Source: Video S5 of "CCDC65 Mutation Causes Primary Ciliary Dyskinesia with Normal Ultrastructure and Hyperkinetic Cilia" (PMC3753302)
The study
The authors study CCDC65, the human counterpart of an algal protein (DRC2) of the nexin-dynein regulatory complex, a part of the ciliary axoneme. They examine a family with a member who has features of primary ciliary dyskinesia, and reduce CCDC65 in cultured airway cells from normal donor lungs.

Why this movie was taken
It shows the silenced condition; companion movies show cells given a non-targeted control shRNA. Primary human tracheobronchial epithelial cells (hTEC) received CCDC65-specific shRNA by lentivirus, were selected with puromycin and differentiated at an air-liquid interface. They were then scraped from the filter as clusters, so that cilia could be viewed from the side. Single panel, phase-contrast high-speed video at 37°C, no fluorescent marker. The caption says normal speed (a companion movie is slowed). Which shRNA sequence was used, the frame interval and the scale are not given for this movie.

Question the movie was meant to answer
How do the cilia of airway cells move when CCDC65 is silenced, and does their motion differ from that of control cells?

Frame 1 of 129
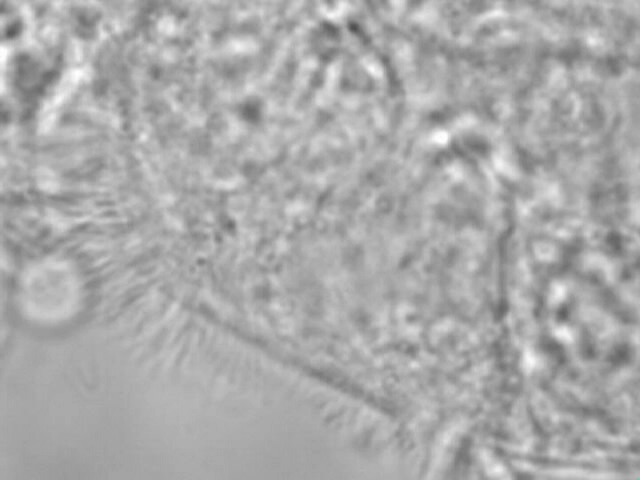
These are airway epithelial cells in a scraped cluster, and their multiciliated members carry a brush of motile cilia on the apical surface, which here borders the open medium. Cilia fan out from this edge as fine, roughly parallel shafts, dense on one stretch and fainter farther along. The dark band beneath them is probably the apical cortex with its rows of basal bodies.

Inside each motile cilium, dynein arms use ATP to slide neighbouring microtubule doublets. The nexin-dynein regulatory complex links the doublets and helps control the dyneins, so that sliding becomes an ordered bend; in normal airway, fast, coordinated strokes then move mucus. CCDC65 is the human counterpart of DRC2, a part of that complex. Silencing it asks whether cilia that have been built can still beat with normal amplitude, waveform and coordination.

At this moment the cells have clearly differentiated and grown cilia, so the shRNA treatment did not prevent ciliogenesis in these cells, although the frame cannot tell how much CCDC65 remains in each. Most shafts appear fairly straight and can be resolved individually, but a single short exposure can freeze even a beating cilium. Their motion must be judged from later frames. The round body touching the cilia is probably a shed cell or bleb.

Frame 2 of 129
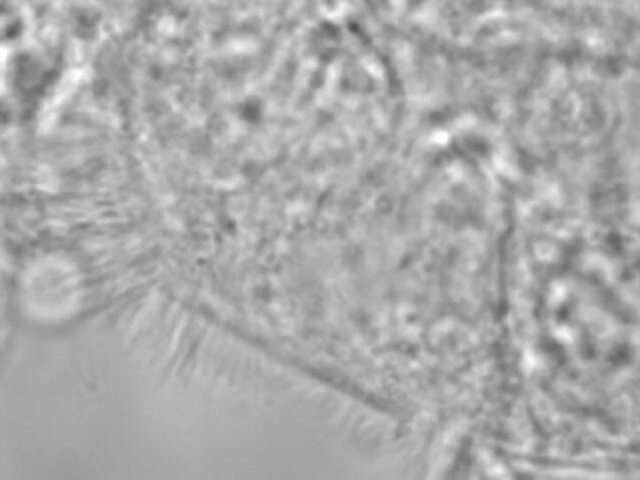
The cilia are moving in some places but not in others, so at least some axonemes in these silenced cells still have working dynein motors. Between the two frames the shafts at the corner of the apical edge go from an even fan to separate tufts. Some now lie toward the round body, while their neighbours point into the medium as thicker, slightly curved bundles. The short cilia near the far end of the edge also change pattern. Between these two groups, a comb of fine, straight, evenly spaced shafts stays where it was, as still as the apical band and the cell bodies. These are probably cilia that are built but not beating, although two frames could also catch them at the same point of a cycle.

The moving shafts pivot or bend only modestly and stay mostly straight, which could reflect a stiff, low-amplitude stroke, as might be expected if doublet sliding is poorly regulated. It could equally be one phase of a normal beat, and some shafts may be pushed passively by active neighbours. Two frames with an unknown interval give neither beat frequency nor full sweep, so whether the motion is abnormal remains open.

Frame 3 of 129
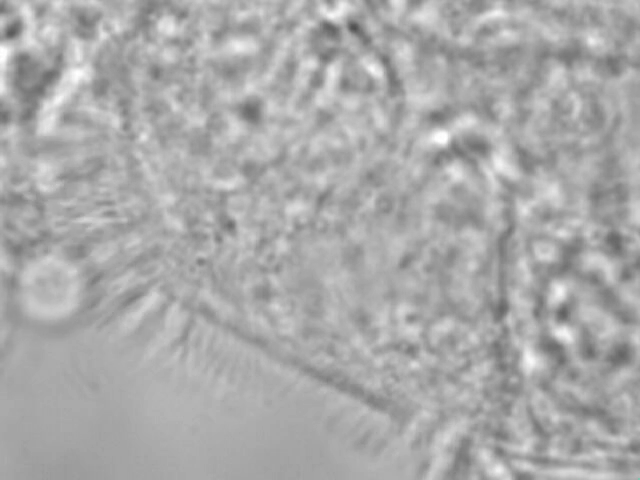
The cilia keep moving, and the tufts of the previous frame have already re-sorted, so they were passing positions in a cycle rather than cilia stuck together. At the corner, shafts that lay against the round body now angle out into the medium and fill the gap beside it. The thick, curved bundles next to them have given way to finer, more evenly spaced shafts. Farther along the edge, short cilia stand out more clearly.

Dyneins are probably driving repeated bending here, with each shaft swinging about its anchored base, since the apical band stays still. The shafts again look fairly straight, which fits a stiff stroke but does not establish one. Neighbouring groups seem to shift in different directions. That could be poor coordination, or the normal phase lag between neighbouring cilia. Individual shafts cannot be followed confidently from one frame to the next, so amplitude and frequency stay open.

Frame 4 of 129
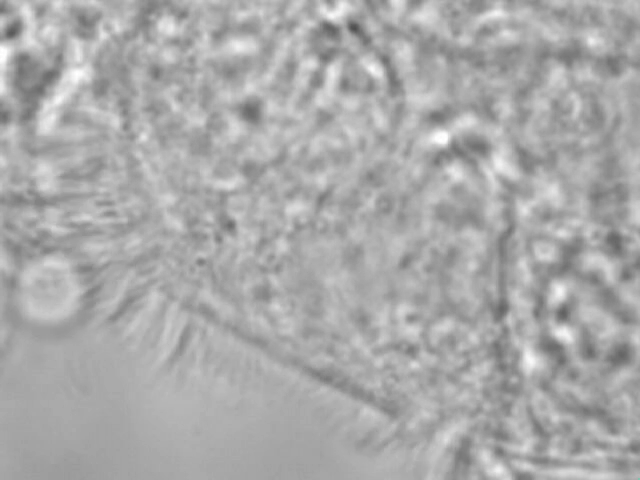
The cilia continue to beat, and the corner shafts gather into thicker, gently curved bundles again, as they did two frames earlier, though not in quite the same positions. This alternation fits a repeating stroke, although four frames with an unknown interval cannot fix its period. The bundle nearest the start of the apical band now bows along its length, so these axonemes can bend as well as pivot at the base. That slightly weakens the impression of straight, stiff shafts, and suggests that local doublet sliding is still being converted into some curvature.

The comb of fine shafts between the corner and the far end has kept the same spacing and tilt in all four frames, while cilia on both sides change. A stalled or held group is therefore more likely than a chance match of phase. Above the round body, long shafts now stand out where the pattern was more broken, and the short cilia near the far end seem to lean closer to the surface. The round body barely shifts despite touching moving cilia; it may be attached, or the strokes reaching it may be weak. Reduced amplitude remains possible, but these frames do not establish it without the control.

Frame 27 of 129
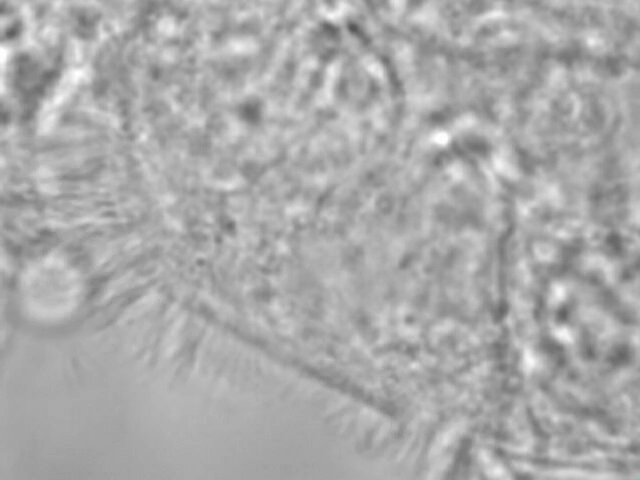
The beat has been sustained through many cycles without visibly running down, so the dyneins are still being switched on and off repeatedly rather than making one last slide. The corner cilia keep re-sorting between an even fan and separate tufts; here they form an intermediate pattern, some shafts slanting toward the round body and others into the medium. The neighbouring comb still has not moved, so motile and apparently immotile cilia stand side by side on this edge. Uneven knockdown between cells could explain that, but so could mucus holding the still shafts or damage from scraping.

Silencing has therefore not stopped all these cilia, though they may retain some CCDC65. In *Chlamydomonas*, loss of another subunit of the regulatory complex, DRC4, leaves cells swimming slowly with a defective waveform [PMC4966937], so persistent motion is compatible with a real defect. The moving shafts sweep mostly straight, with limited curvature, which fits a stiff stroke, but the few positions sampled per beat could miss the strongest bends.

Deeper in the cluster, a small rounded, vacuole-like structure has widened by about a third and gained a clearer rim, while the cells around it look much as before. It may be a vacuole swelling after scraping, or a body moving locally into focus. The round body beside the cilia has not been carried away, so it is probably tethered, or net propulsion here is weak.

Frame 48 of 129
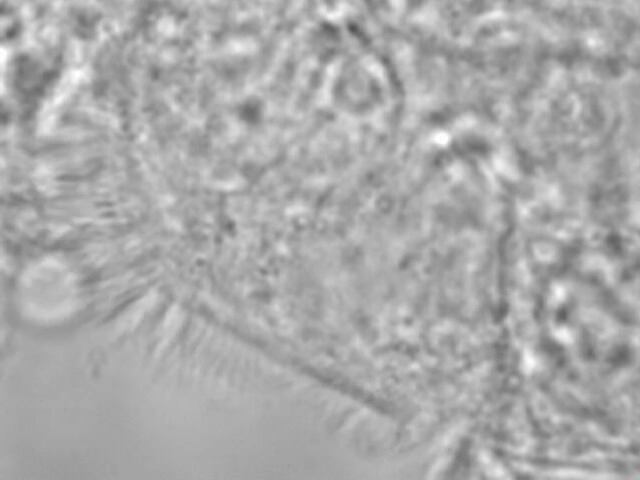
The silenced cells keep beating their cilia in much the same way, with no sign of fatigue or loss of cilia, but neighbouring groups do not share one tempo. The corner tufts that point into the medium complete a beat in about 2.3 frames, while the cilia beside and above the round body take nearer three. The same edge therefore carries at least two rhythms, with the still comb next to the faster one. Separate cells with differently set axonemes could produce this, and it suggests that fluid coupling is not locking the groups together.

The moving shafts still swing through an apparently limited arc and bend little. If doublet sliding is poorly controlled, dyneins could cycle rapidly yet produce a stiff, shallow stroke, so a brisk beat would not guarantee effective clearance. A small speck in the medium below the corner has become clearer; it wavers through each beat while drifting about a third of a cilium's length toward the cilia. Net transport near these cilia is therefore slow, although one particle says little. The vacuole-like structure went on enlarging until about frame 40 and now changes only slightly. Only the control can show whether this arc and tempo are abnormal.

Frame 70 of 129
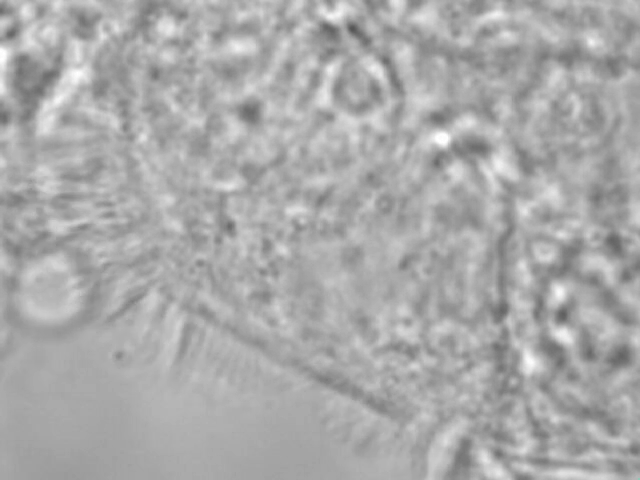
The cilia are in the same state as before: the corner tufts beat in about 2.3 frames and their neighbours by the round body in nearly three, through a similarly limited arc, while the comb beside them stays still. The dyneins have kept cycling in the motile groups, and the ciliated stretches and apical band are unchanged.

The speck beside the corner cilia is more informative. It rocks back and forth as they beat, yet over some ten beats it has moved only about half a cilium's length, toward the corner shafts. If it is the same particle, that displacement makes firm tethering unlikely, although mucus could still hold it loosely. At this scale viscosity dominates, so a stiff stroke that nearly retraces its path stirs fluid with little pumping; net flow needs a recovery stroke that differs from the power stroke. Poorly regulated doublet sliding could cause that loss of asymmetry. In mice lacking another subunit, GAS8 (DRC4), the tracheal cilia that still move have a rigid, short stroke and bead transport almost stops [PMC4966937]. However, one particle near the edge of a scraped cluster is weak evidence, and the control is needed for comparison.

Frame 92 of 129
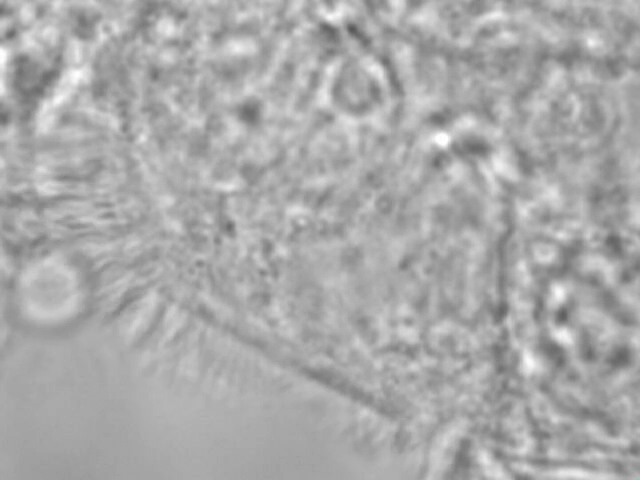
The cilia keep beating with no visible decline. The corner shafts still swing between a fan and tufts through a limited arc, at about 2.3 frames per beat and so faster than their neighbours, and the comb next to them is still motionless. Dynein activity is therefore still being cycled in the same groups, and nothing here suggests that moving axonemes fail with continued use or that still ones start up.

What has changed is the medium: the speck that rocked beside the corner cilia has faded out. Over about frames 74 to 80 it alternates between a spot and a pale ring and then blurs away, without travelling far along the edge. It therefore probably left the plane of focus rather than being swept off within it. Flow across the plane could have carried it, or it could simply have drifted, so net transport is not settled either way. The round body stays beside the cilia, but it may be attached and so says little about flow. A restricted, stiff stroke remains plausible from the shafts themselves, while its effect on clearance is unresolved.

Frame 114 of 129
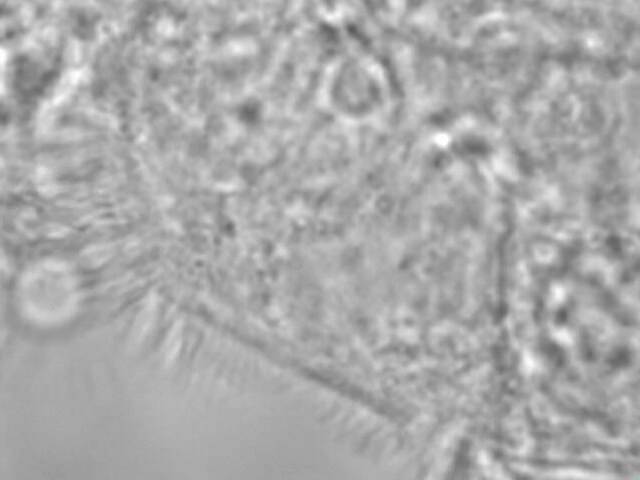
The silenced cells keep their cilia beating without visible decline, so dynein cycling remains stable. The corner cilia hold their beat of about 2.3 frames, faster than the roughly three-frame beat around the round body, and the comb beside them remains still. Over these last frames the corner shafts gather into a long, dense tuft and then separate into shorter tufts, with each group staying within a limited arc and bending only slightly.

This persistence argues against progressive energy failure or damage as the cause of the shallow stroke; if it is abnormal, a constant property of the axoneme, such as poor control of doublet sliding, is more likely. In one patient lacking DRC1, another subunit of the regulatory complex, some airway cells had stiff cilia, some a reduced amplitude, some immotile cilia and some normal motion [PMC10224902]. The mixture on this edge, with stiff-looking beating beside motionless shafts, resembles that range, although here uneven knockdown, mucus or handling could also give it. Only two or three sampled positions per beat cannot define the waveform. The speck has not reappeared beside the corner cilia, so net flow remains unresolved.

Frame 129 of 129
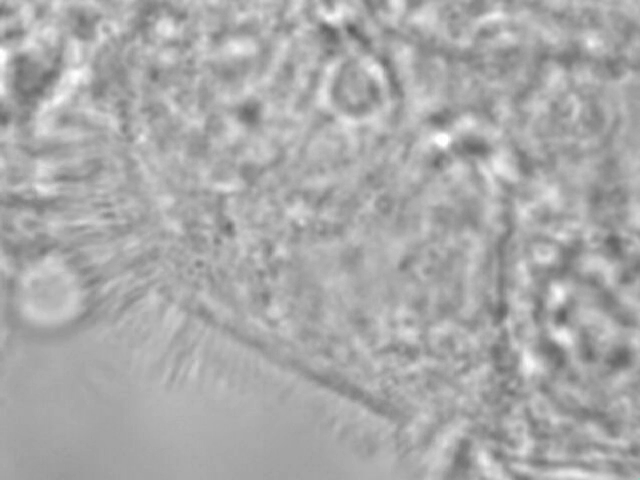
The silenced cells are still beating their cilia at the end of the movie, so the moving axonemes have kept cycling their dyneins throughout. Over the last frames the corner cilia spread, gather into a dense tuft and then swing away from the round body. Cilia above the body come back to nearly the same pattern after three frames, but the corner does not. The two groups have kept different tempos all along, about 2.8 frames per beat above the body and 2.3 at the corner, so they drift in and out of step rather than holding a fixed phase. Differences between neighbouring cells, or weak coupling across a short stroke, could explain this. Between the corner and the far end, the comb of straight shafts has not beaten at any point.

The moving shafts bend a little but mostly swing as stiff units. Residual dynein control probably still permits oscillation, while reduced CCDC65 may limit how sliding becomes curvature. The movie thus shows persistent, apparently shallow motility in most of this cluster and immotility in one stretch, rather than general paralysis. Whether that is a defect depends on the control, and knockdown level and net clearance remain unknown.

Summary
Multiciliated airway cells move fluid when axonemal dyneins slide microtubule doublets and the nexin-dynein regulatory complex, which includes CCDC65, helps shape that sliding into ordered bends. In this silenced cluster the cells had built extensive cilia by frame 1, and most visible groups were moving by frames 2–4, with corner cilia alternating between an even fan and tufts. They were still beating in every later stretch (through frame 129), with no visible decline. The corner tufts beat in about 2.3 frames and the cilia by the round body in about three, a difference kept throughout. Between the corner and the far end of the edge, a comb of straight shafts never beat.

The moving shafts swung mostly as fairly straight units through an apparently limited arc, with some curvature in frame 4. A speck rocked near the corner and drifted slowly toward the cilia, by about two thirds of a cilium's length between frames 24 and 60, then blurred out of focus over frames 74–80. The apical band stayed in place, while a rounded structure inside the cluster enlarged over roughly the first 40 frames.

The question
After CCDC65 silencing, most of these cilia remain motile. They beat persistently and rhythmically and look stiff and shallow, with limited bending, while one stretch is motionless. This argues against general paralysis and fits altered control of doublet sliding.

The control companion movies suggest that the motion does differ. Control cilia sweep widely, curl strongly and fold toward the cell surface in each cycle, and no comparable still comb stands out. Their beat takes about four to six frames, so the silenced cilia cycle roughly twice as fast if both were recorded and played at the same rate, as the matching fourfold sampling of the slowed versions suggests. The slowed versions also make aliasing unlikely as the source of the tempos here. One cluster per condition, an unstated frame interval and scale, and an unknown knockdown level limit this comparison, and net clearance remains unresolved. A rigid, short stroke with many static cilia is known from mouse trachea lacking GAS8 (DRC4), although the cilia that moved there beat somewhat more slowly [PMC4966937].

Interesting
1. Beating and motionless cilia stand side by side. Knockdown may be deeper in one cell, or mucus or scraping may hold those shafts. I am confident that they are still, but not of the cause. CCDC65 staining of the same cells after imaging, with washed controls, would test this.

2. Adjacent groups keep different tempos, about 2.3 and three frames per beat. A short, stiff stroke may couple neighbours too weakly to lock them, or the cells may simply differ. Confidence in the two tempos is high, in the cause low. Phase mapping at several medium viscosities, in control and silenced cells, would test this.

3. A vacuole-like structure widens by about half over roughly the first 40 frames, then stays nearly stable. It could be a vacuole swelling after scraping, or a body moving locally into focus. I am confident of the change, but not of its identity. Focal stacks with membrane and endolysosomal dyes, in control and silenced cells, would test this.

